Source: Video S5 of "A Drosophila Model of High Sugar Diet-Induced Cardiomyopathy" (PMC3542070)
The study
The authors feed adult Drosophila a high-sucrose diet (1.0 M) or a low-sucrose control diet (0.15 M) after eclosion, film the exposed, beating heart, and test how diet and particular genes affect its function. The fly heart is a linear tube.

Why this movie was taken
It is the example for a chico mutant. chico encodes the fly insulin receptor substrate, and chico1 is a null allele. The adult was fed high sucrose for three weeks after eclosion. The caption says only "chico1"; the text describes heterozygotes (chico1/+), so this is probably one. The comparison is w1118 controls, not shown here. The single greyscale panel is a high-speed optical recording of a dissected fly; no fluorescent marker is mentioned. The methods give 100-140 frames per second at capture, but the file holds 749 frames of which about 375 are distinct, so its real time step is uncertain. No clock, scale bar or labels are visible, and orientation is not stated.

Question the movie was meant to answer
How does the heart of this fly beat, in its timing, regularity and wall movement?

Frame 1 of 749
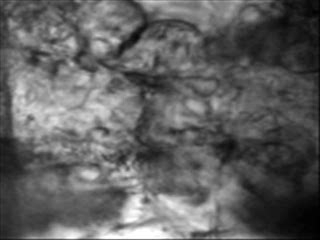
The fly heart is a single-layered muscular tube along the dorsal midline of the abdomen. Paired cardiomyocytes enclose the lumen, their mainly circular myofibrils squeeze it, and haemolymph enters through slit-like ostia. The beat is myogenic: pacemaker activity and calcium cycling can drive it after the nerves are cut away, so an opened fly's heart keeps beating in oxygenated saline. Pericardial nephrocytes and fat body flank the tube, and alary muscles suspend it.

Here the tube probably runs lengthwise across the field as the broad, finely streaked band, seen by unlabelled transmitted-light contrast. The large, rounded, granular bodies along one flank are probably pericardial or fat cells. A dark, curved constriction crosses the band and could be a valve or a segmental boundary, or overlying tissue.

The band looks wide, which would fit a relaxed heart, but one still cannot give the phase of the beat, and overlying tissue blurs the walls.

Chico relays insulin-receptor signals to PI3K and Akt, so this probable heterozygote, after three weeks on high sucrose, tests how reduced insulin signalling affects cardiac function. What to follow is how far the walls move inward, how long they stay contracted or relaxed, and whether successive beats are evenly spaced.

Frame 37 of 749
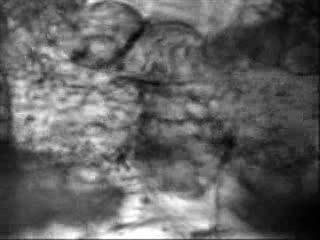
The heart completes one beat, rests, and beats again. From the wide state at frame 1 the circular myofibrils shorten abruptly: by frame 3 the rounded cell beside the tube is pulled inward, opening a clear space behind it, lengthwise folds crowd the wall, and a forked dark line, perhaps a valve edge, appears in the neighbouring segment. By 7 the wall has sprung back to an intermediate, streaked position, which it holds almost unchanged to 29. At 31 the tube is briefly wide and smooth again, at 33 it is squeezed, and by 37 it is back at that plateau.

The flanks move apart when the tube widens and together when it narrows, so this is wall motion rather than drift of the fly. The squeeze is probably systole, as calcium activates the myofibrils, and the long plateau diastole. The quick widening just before the squeeze is largest in the neighbouring segment and may be haemolymph pushed in by a contraction starting elsewhere in the tube. Some resting tone cannot be excluded.

The two squeezes are about 30 frames apart; a single interval cannot show regularity, or implicate chico or sugar.

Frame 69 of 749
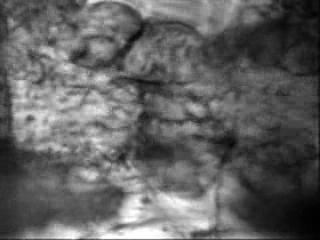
The heart rests for most of this cycle and then contracts once. From frame 37 to 63 the walls and lengthwise streaks hold almost still after a slight final settling. At 65 the squeeze is under way: the rounded cell beside the tube is already being drawn inward and an oblique dark line, perhaps a valve edge, forms in the neighbouring segment, although that segment has hardly narrowed yet. At 67 both are fully squeezed, folds crowd the wall and both flanks have converged, and by 69 nearly every landmark is back, so squeeze and recovery fit within about six frames.

The segment beside the rounded cells therefore seems to shorten just ahead of its neighbour, as expected if a wave of excitation and calcium release passes along the tube and pushes haemolymph before it. The steady, exactly regained plateau fits diastole, with recoil of the stretched tissue resetting the wall.

This squeeze follows the previous one by about 34 frames, against about 30 before it. Two similar intervals suggest fairly steady pacing, though too few beats have passed to judge rhythm.

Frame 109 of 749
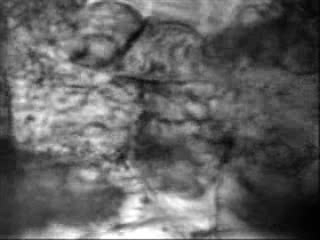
The heart rests after the last beat and then beats once more. From frame 69 to about 77 a curved fold beyond the rounded cells becomes distinct, a slower end to recovery that is probably elastic re-settling of the wall and attached tissue. The segment then holds position to 101. At 103 it widens briefly: the wall smooths, the rounded cells are pushed outward and the far flank of the neighbouring segment moves the other way. At 105 the rounded cell is drawn well inward and the forked line returns in the neighbouring segment, and by 109 the wall is almost back at its plateau.

The order is again widening, then squeeze, then rest. Haemolymph driven from a part of the tube that contracts earlier would stretch this segment just before its own calcium-driven shortening.

The squeeze comes about 38 frames after the previous one, so the intervals have been about 30, 34 and 38. The squeeze itself takes no longer; the extra time is spent at rest. This suggests that the pacemaker is slowing while contraction and relaxation stay brisk, though what slows it cannot be read here.

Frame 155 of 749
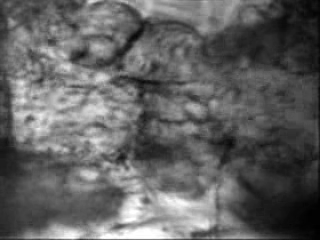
The heart rests for about 40 frames and then beats again, more slowly paced than before. From frame 109 to 147 the wall beside the rounded cells, its streaks and the folds in the neighbouring segment keep their positions. At 149 the tube is wide and smooth, with the flanks pushed apart, most strongly in the neighbouring segment. At 151 it is fully squeezed, with the rounded cell pulled inward and a clear space behind it, and by 155 it is nearly back at its plateau.

The interval since the last squeeze is about 46 frames, continuing the sequence of about 30, 34, 38 and now 46. The beat is not weaker for the wait: the flanks converge about as far as they did at 67 and 105. So the cardiomyocytes still release and clear calcium quickly, and the lengthening falls on diastole.

A pacemaker whose cells take progressively longer to reach threshold would explain this steady slowing better than random dropped beats. Intermittent conduction into this segment is not excluded, and neither chico, sugar nor the dissection can be singled out as the cause.

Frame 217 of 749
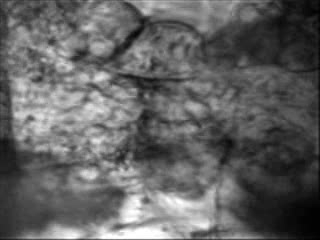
The heart stays in diastole through this interval, its longest rest so far, with no beat since frame 151. After settling from that beat the segment is almost still, except that the rounded-cell flank creeps slightly outward and a fold beside the rounded cells turns from lengthwise to oblique by about 207. The far flank does not move. Slow filling, fading muscle tone as calcium falls, or gentle creep of attached tissue could each produce this.

From about 213 to 217 the creep begins to quicken: the dark boundary under one rounded cell shifts outward and its lower border blurs. This is not a squeeze, since the wall moves away from the tube. It could be the start of filling, or of a pull on the heart from tissue attached to that flank.

About 66 frames have now passed without a contraction, after intervals that had lengthened from about 30 to 46. The pacemaker therefore seems to be slowing further or to have failed to reach threshold, or the impulse is not arriving here.

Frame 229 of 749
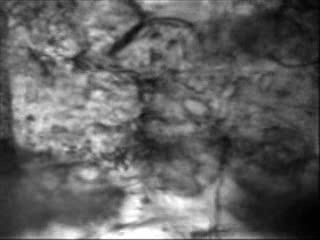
The heart is displaced toward its rounded-cell flank here, in a way unlike its beats. Between frames 217 and 223 the rounded cells and the wall beside them shift outward, mostly by 221, and the neighbouring cells also slide along the tube's axis. The deeper landmarks and the far flank follow in the same direction, by smaller amounts, instead of moving the opposite way as they did at 149. Parts of the preparation farther away stay put, so this is not drift of the whole fly.

The tube therefore looks dragged and somewhat stretched toward one side rather than simply filled. A pull from an alary or body-wall muscle attached on that flank is the likeliest explanation; alary muscles do link each side of the heart to the body wall (PMC10822924). A contraction in a part of the heart not in view could also tug or distend it. No squeeze accompanies the shift, so this is probably not a beat of this segment.

The displacement is held to about 225 and is easing by 229, where fine streaks begin to reappear along the wall.

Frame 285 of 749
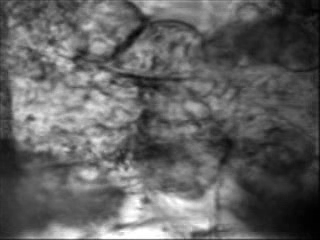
The heart segment settles back slowly after its sideways displacement, without beating. Between frames 229 and about 247 the wall and rounded cells return most of the way, fast at first and ever more slowly, so that the rounded cells' lower borders reappear and the wall gathers again into folds and streaks. From 257 to 285 it is nearly motionless, but still a little outward of where it rested before.

This decaying return over tens of frames is very different from the recovery after a squeeze, which takes only a few. It fits passive elastic and viscous recoil of stretched wall and attached tissue, or slow relaxation of the muscle that pulled on the heart, better than a calcium-driven contraction: neither flank overshoots inward and the forked line in the neighbouring segment does not form.

About 134 frames have now passed since the squeeze at 151. The segment is probably in a prolonged diastole, because its pacemaker is silent or the impulse fails to arrive. An attempted beat elsewhere in the tube, felt here only as the displacement, remains possible.

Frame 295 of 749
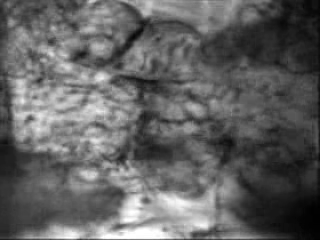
The heart beats again after a rest of about 138 frames. At frame 287 the tube is wide: its folds smooth out, the rounded cells are pushed outward and the far flank of the neighbouring segment moves the other way. At 289 both flanks have come in, the rounded cell beside the tube is drawn past its resting place, and the forked line returns in the neighbouring segment. At 291 that neighbouring segment has narrowed further while the first is already letting go, and by 293 both are close to rest, unchanged at 295.

The opposed flanks distinguish this from the one-sided drag near 223. The order suggests that haemolymph pushed ahead of a contraction first distends the segment, and that the wave of calcium-driven shortening then passes along it into its neighbour. The beat also returns the rounded cells to their usual position, which they had not fully regained on their own.

Earlier squeezes came at intervals of about 30, 34, 38 and 46 frames, so this long gap follows progressive slowing. Failure of the pacemaker or of conduction could explain it; the wall's brisk response shows that the muscle itself remains able to contract.

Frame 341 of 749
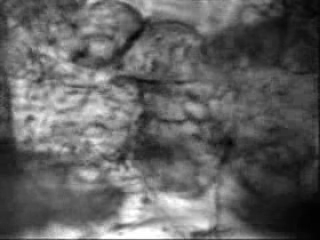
The heart rests through most of this interval and then beats once near its end. From frame 295 to 331 the rounded cells, their junction and the deeper folds in the neighbouring segment hold position, while the fold beside the rounded cells turns slowly oblique and that flank creeps very slightly outward. A similar creep ran through the earlier long rest, so the wall probably keeps filling slowly, loses residual tone, or is eased outward by attached tissue.

At 335 the squeeze has begun: the rounded cell is drawn inward and the forked line appears in the neighbouring segment, which has barely narrowed. At 337 both segments are fully squeezed with the flanks drawn together, and by 341 the wall is back at its plateau with the fold lying lengthwise again. The beat thus resets the slow creep, as recoil from a strong squeeze would.

The interval since the last beat is about 48 frames, close to the 46 seen before the long gap. The pacemaker has resumed at a slow rate; the squeeze is as full as earlier ones, so slowness does not come from weaker muscle.

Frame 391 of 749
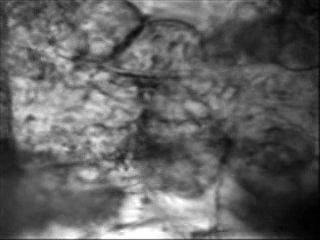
The heart rests in diastole and is then displaced outward at the very end of the interval, without beating. From frame 341 to about 383 the rounded cells and deeper landmarks hold position apart from a faint outward creep of the rounded-cell flank, and the fold beside the rounded cells again turns from lengthwise to oblique by about 366. The same slow turn followed the last two beats, so it is probably part of late refilling, fading tone or re-settling of attached tissue.

Between 389 and 391 the shift quickens. The wall and rounded cells move outward, and the dark cell beside the neighbouring segment goes with them, while the far flank stays put or follows very slightly. This is how the one-sided drag near 217-223 began, so a pull from an alary or body-wall muscle is again likely, though early filling is possible.

About 54 frames have passed since the squeeze at 337, already longer than the preceding interval of about 48. The heart is still pacing slowly, with no visible reason for it.

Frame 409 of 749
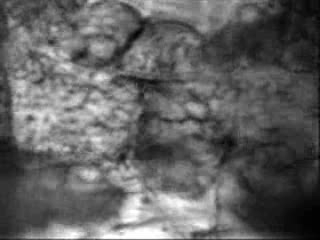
The heart is first dragged to one side, then widens and contracts sharply. By frame 393-395 the rounded cells, wall and far flank have all shifted toward the rounded-cell side, as near 221-223, so this is more a pull than filling. Between 397 and 401 the pattern changes: the rounded cells ease back while the far flank of the neighbouring segment moves the other way, so that segment is now truly wide. At 403 both flanks are pushed far apart and the folds flatten (compression adds to the smoothness). At 405 both have come back, the rounded cell is drawn in past its resting place and folds crowd the wall; by 409 most landmarks are near rest.

The final widening and squeeze repeat the order seen at 287-289, supporting haemolymph pushed in ahead of a calcium-driven contraction. The widening is the largest so far. This time the drag leads straight into a beat, so it may be linked to activity elsewhere in the heart, or may stretch the wall and help trigger it; a coincidence is also possible.

The interval since 337 is about 68 frames.

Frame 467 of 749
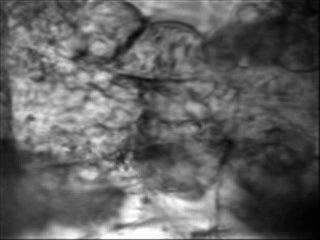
The heart segment finishes recovering from the squeeze at 405, then stays mechanically quiet. Between frames 409 and 428 the fold beside the rounded cells turns from lengthwise to oblique, with little further change after about 438, while the rounded-cell flank creeps very slightly outward and the neighbouring segment's deeper folds hold position. Sharper compression after 409 exaggerates the turn, but a similar one followed the earlier slow beats. It is probably a late phase of diastole, with wall and attached tissue re-settling, slow refilling, or residual tone fading as calcium falls.

No beat occurs here, and the one-sided drag that ended two earlier rests has not returned. At least 60 frames have now passed since the last squeeze, close to the preceding interval of about 68 but far short of the gap of about 138. The pacemaker may simply be firing slowly, or conduction may have failed; a still wall cannot separate the two.

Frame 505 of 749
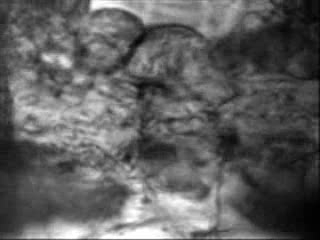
The heart beats twice in this interval, and its long rests give way to a shorter one. Just after frame 467, at 469, the neighbouring segment widens; at 471 the rounded cell beside the tube is pulled well inward, the far flank comes toward the tube and the forked line returns. The wall is back near its plateau by 475 and holds there to 501. At 503 a second squeeze starts beside the rounded cells, and at 505 it is complete, with a clear space behind the cell and folds crowding the wall.

The first squeeze ends a rest of about 66 frames; the second follows about 34 frames later, the shortest interval since the opening beats. The two converge the flanks equally, so the force of the beat does not depend visibly on how long the heart has rested or filled. So large a squeeze from the plateau also shows that the plateau is not full contraction, favouring diastole, though partial tone remains possible.

The pacemaker has therefore probably begun to recover its pace, or conduction into this segment has improved. The fold beside the rounded cells lies lengthwise again after 473 because the beat at 471 reset it.

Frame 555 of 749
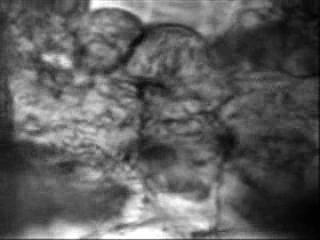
The heart beats faster, with squeezes at 505, 531 and 555. The segment recovers from the first by about 513 and holds through 527. At 529 it is wide: the wall spreads over the rounded cells' lower borders, pushes them outward and smooths its folds, while the far flank of the neighbouring segment moves the other way. At 531 the rounded cell is pulled well inward with a clear space behind it, and by 535 the wall is close to its plateau. The sequence repeats, with widening at 553 and a full squeeze at 555.

Intervals of about 26 and 24 frames follow one of about 34 and, before that, one of about 66. Pacing is therefore speeding up over several beats. Pacemaker cells that depolarise faster after each beat would give this pattern; recovery from intermittent conduction block would tend to restore a fixed rate in one step.

The shorter cycle comes out of the rest, since widening, squeeze and recovery still take only a few frames. The recovered wall reaches nearly the same intermediate position each time, a stable resting set-point, possibly with some tone.

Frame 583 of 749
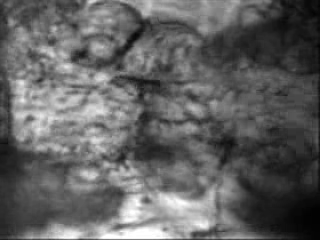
The heart continues its faster pace, recovering from the squeeze at 555 and contracting again about 24 frames later. By 560 the rounded cell beside the tube has sprung back outward, and the segment rests almost still through 574. At 577 that cell is again pulled inward and a forked dark fold, perhaps a valve edge, reappears in the neighbouring segment, which has hardly narrowed; by 579 both segments are fully squeezed. The contraction thus reaches the segment beside the rounded cells slightly before its neighbour, as in a wave travelling along the tube. By 583 the wall is back at its plateau.

The whole squeeze and recovery lasts under about nine frames, so calcium is probably cleared and cross-bridges released quickly. This supports reading the plateau as diastole, though some tone could remain. Any preceding widening would have fallen between 575 and 577, unseen.

Intervals of about 26, 24 and 24 frames show that firing can be regular once the pace has picked up. The irregularity lies in how the pace drifts, slow earlier and fast now; its cause remains open.

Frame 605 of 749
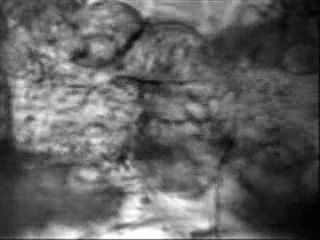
The heart keeps up its faster run, contracting again about 22 frames after the last squeeze. The segment lies almost still from 583 to 597. At 599 the rounded cell beside the tube is already moving inward and the forked fold reappears in the neighbouring segment; by 601 that cell is fully drawn in, with a clear space behind it, and the far flank has come toward the tube. By 605 everything is back near the plateau, so any widening, squeeze and recovery all fit within eight frames, about a third of the cycle.

Squeezes at 531, 555, 579 and 601 are now almost evenly spaced, at about 24, 24 and 22 frames. The pacemaker and calcium cycling can evidently sustain a steady rhythm for several beats, and each contraction is about as large as those that followed long rests. The slow spells earlier therefore probably reflect how often this segment is excited rather than how well its muscle works. A slow drift in pacemaker rate would explain them; conduction failure is harder to exclude for the one gap of about 138 frames.

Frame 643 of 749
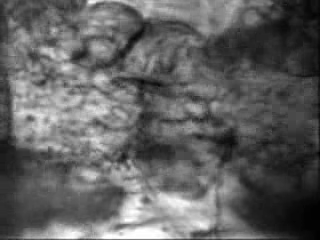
The heart beats twice here, so its run is unbroken. The segment rests to 617, starts to squeeze beside the rounded cells at 619 while the neighbouring segment's far flank is still pushed outward, and is fully squeezed at 621, with the rounded cell drawn inward and the forked dark fold back in the neighbouring segment. It settles by about 625 and rests through 637. At 639 the tube is wide and smooth, at 641 it is fully squeezed again, and by 643 it has mostly recovered, which is why the last moment looks like only a mild contraction.

The order of widening, squeeze at the first segment and then at its neighbour repeats what calcium-driven shortening travelling along the tube would produce, with haemolymph pushed ahead of it.

The two intervals are each about 20 frames, slightly shorter than the 22-24 before them. No beat is skipped, so there is no sign of conduction block in this run; the pacemaker is gently speeding up while relaxation keeps pace with it.

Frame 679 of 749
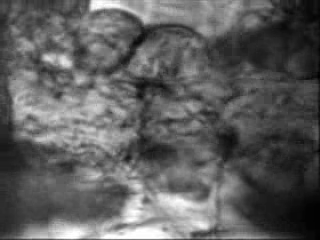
The heart is beating quickly and evenly, with two more strong contractions at 661 and 679, about 20 and 18 frames after the ones before them. The segment is back at its plateau by 649, squeezes at 659-661, rests at 667-673, widens at 677 and squeezes again at 679. Each time the rounded cell beside the tube is pulled inward, both flanks draw together and the forked fold returns in the neighbouring segment, which narrows just after the first.

The spacing is shorter than the run's earlier 24, so the pacemaker has probably sped up a little with each few beats. The wall still regains its usual position between beats, suggesting that calcium clearance and relaxation keep pace, and the shorter cycle comes mainly out of rest.

The run is now unbroken since 505, with intervals falling gradually from about 26 to 18 frames. Together with the earlier lengthening from about 30 to 46, this suggests that the pacing rate waxes and wanes, with the long gap at its slowest point.

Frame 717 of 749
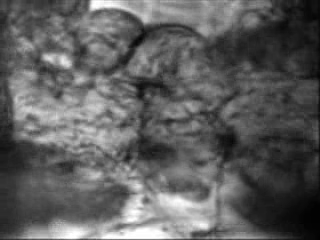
The heart holds its fast, even rhythm, with contractions at 699 and 717 following the one at 679, about 20 and 18 frames apart. At both, the rounded cell beside the tube is pulled inward, a clear space opens next to it and the forked fold returns in the neighbouring segment. At 697 the first segment is already narrowing while the neighbour's far flank is still pushed slightly outward, again as if haemolymph were driven along the tube ahead of the contraction; at 715 a brief widening precedes the squeeze.

By 685, and again by 704, the wall is back at its plateau and then holds almost still for at least 6 or 7 frames. Calcium clearance and relaxation therefore still leave a quiet phase at this rate, with no visible build-up of tone.

The near-equal spacing since 601, at about 18-20 frames, suggests that the pacemaker has settled after speeding up. The heart can thus pace steadily, and its irregularity lies in the slow change of rate across the movie; why the rate changes remains unknown.

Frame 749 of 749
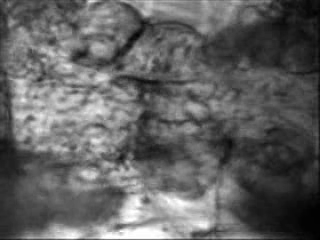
The heart completes one more beat of its fast run and is at rest when the movie ends. The segment has recovered by about 722 and lies almost still through 731. At 735 the rounded cell beside the tube is drawn fully inward, opening the clear space next to it, and the forked fold returns in the neighbouring segment; at 737 the first segment is already letting go while its neighbour is still narrow, and by 744 all is back at the plateau, unchanged at 749. The squeeze is about as large as those before it.

The spacing since 717 is about 18 frames, the same as the shortest intervals of the run, so the faster pace is maintained to the end.

Across the movie, brisk contractions of nearly constant size start from a repeatable resting position, probably diastole with perhaps some tone. Calcium cycling and relaxation therefore seem to work well enough, while the pace is unstable: it slowed, nearly failed for one long gap, and then recovered beat by beat. One fly cannot show whether chico, sugar or the dissection is responsible.

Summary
The fly heart is a muscular tube driven by its own pacemaker. Calcium shortens its mostly circular myofibrils, and the walls then relax and spring back. Real time is uncertain, so all times are file frames.

This segment squeezes 21 times, at about 3, 33, 67, 105, 151, 289, 337, 405, 471, 505, 531, 555, 579, 601, 621, 641, 661, 679, 699, 717 and 735. The intervals lengthen from about 30 to 34, 38 and 46 frames; one gap of about 138 follows, then intervals of about 48, 68 and 66, then 34, 26, 24, and finally 18-20. In many beats the tube widens briefly, then squeezes and returns within a few frames to nearly the same resting position, probably diastole, although some muscle tone is possible. Squeezes after long and short rests are similar in size. During the long gap, near 219-225, and again near 391-395, the tube is dragged toward its rounded-cell flank without a squeeze; the first drag takes tens of frames to settle. The pacing rate therefore wanes and recovers, while contraction and relaxation stay brisk.

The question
The movie answers the question for timing and direction of movement. The rhythm is irregular over the whole recording but nearly even from 531 on, and the change is gradual. By the same measure, the wild-type fly on low sucrose (Video S1) beats every 10-12 file frames and the wild-type fly on high sucrose (Video S2) every 12-18, so this heart is slower and far less regular than either. Widening pushes the flanks apart (149, 287, 403, 529), and squeezing draws the rounded cell and far flank inward (105, 289, 405, 505, 717). Squeeze and recovery take under about nine frames. The segment beside the rounded cells often narrows just before its neighbour (65, 335, 577, 697), so the contraction probably travels along the tube.

Diameters and fractional shortening cannot be read, because the wall edges are blurred and there is no scale. The capture rate cannot be applied directly to the distinct frames: it would give over 10 beats per second, whereas dissected young wild-type hearts typically beat at 1-3 Hz (PMC5459509), so frames were probably dropped. Each condition is one fly, and no chico fly on low sucrose is shown, so nothing can be attributed to chico or to its combination with sugar.

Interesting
1. The beat interval lengthens over several beats, one long gap follows, and it then shortens again to about 18 frames. Waxing and waning of the pacemaker fits this gradual course better than beats dropped by conduction block, though block could explain the single gap. I am confident of the intervals, less so of the cause. Calcium imaging along the whole tube, with pacing, would separate the two; longer recordings of many flies would show whether it depends on genotype.

2. The tube widens just before squeezing in many beats, most strongly in the neighbouring segment. Haemolymph pushed ahead of a travelling contraction would do this. I am fairly sure of the sequence and moderately sure of the mechanism. Filming several segments together at full frame rate, with a calcium reporter, would test it.

3. The heart is twice pulled to one side, near 219 and 391, when beats are rare. Both flanks move the same way, so this is not simple filling. An alary or body-wall muscle twitch is likely, and a failed or distant beat is possible. The second drag leads into a beat within about ten frames, so stretch might help trigger one. My confidence in the cause is low; labelling the alary muscles while filming, or cutting them on one side, would show whether they pull.

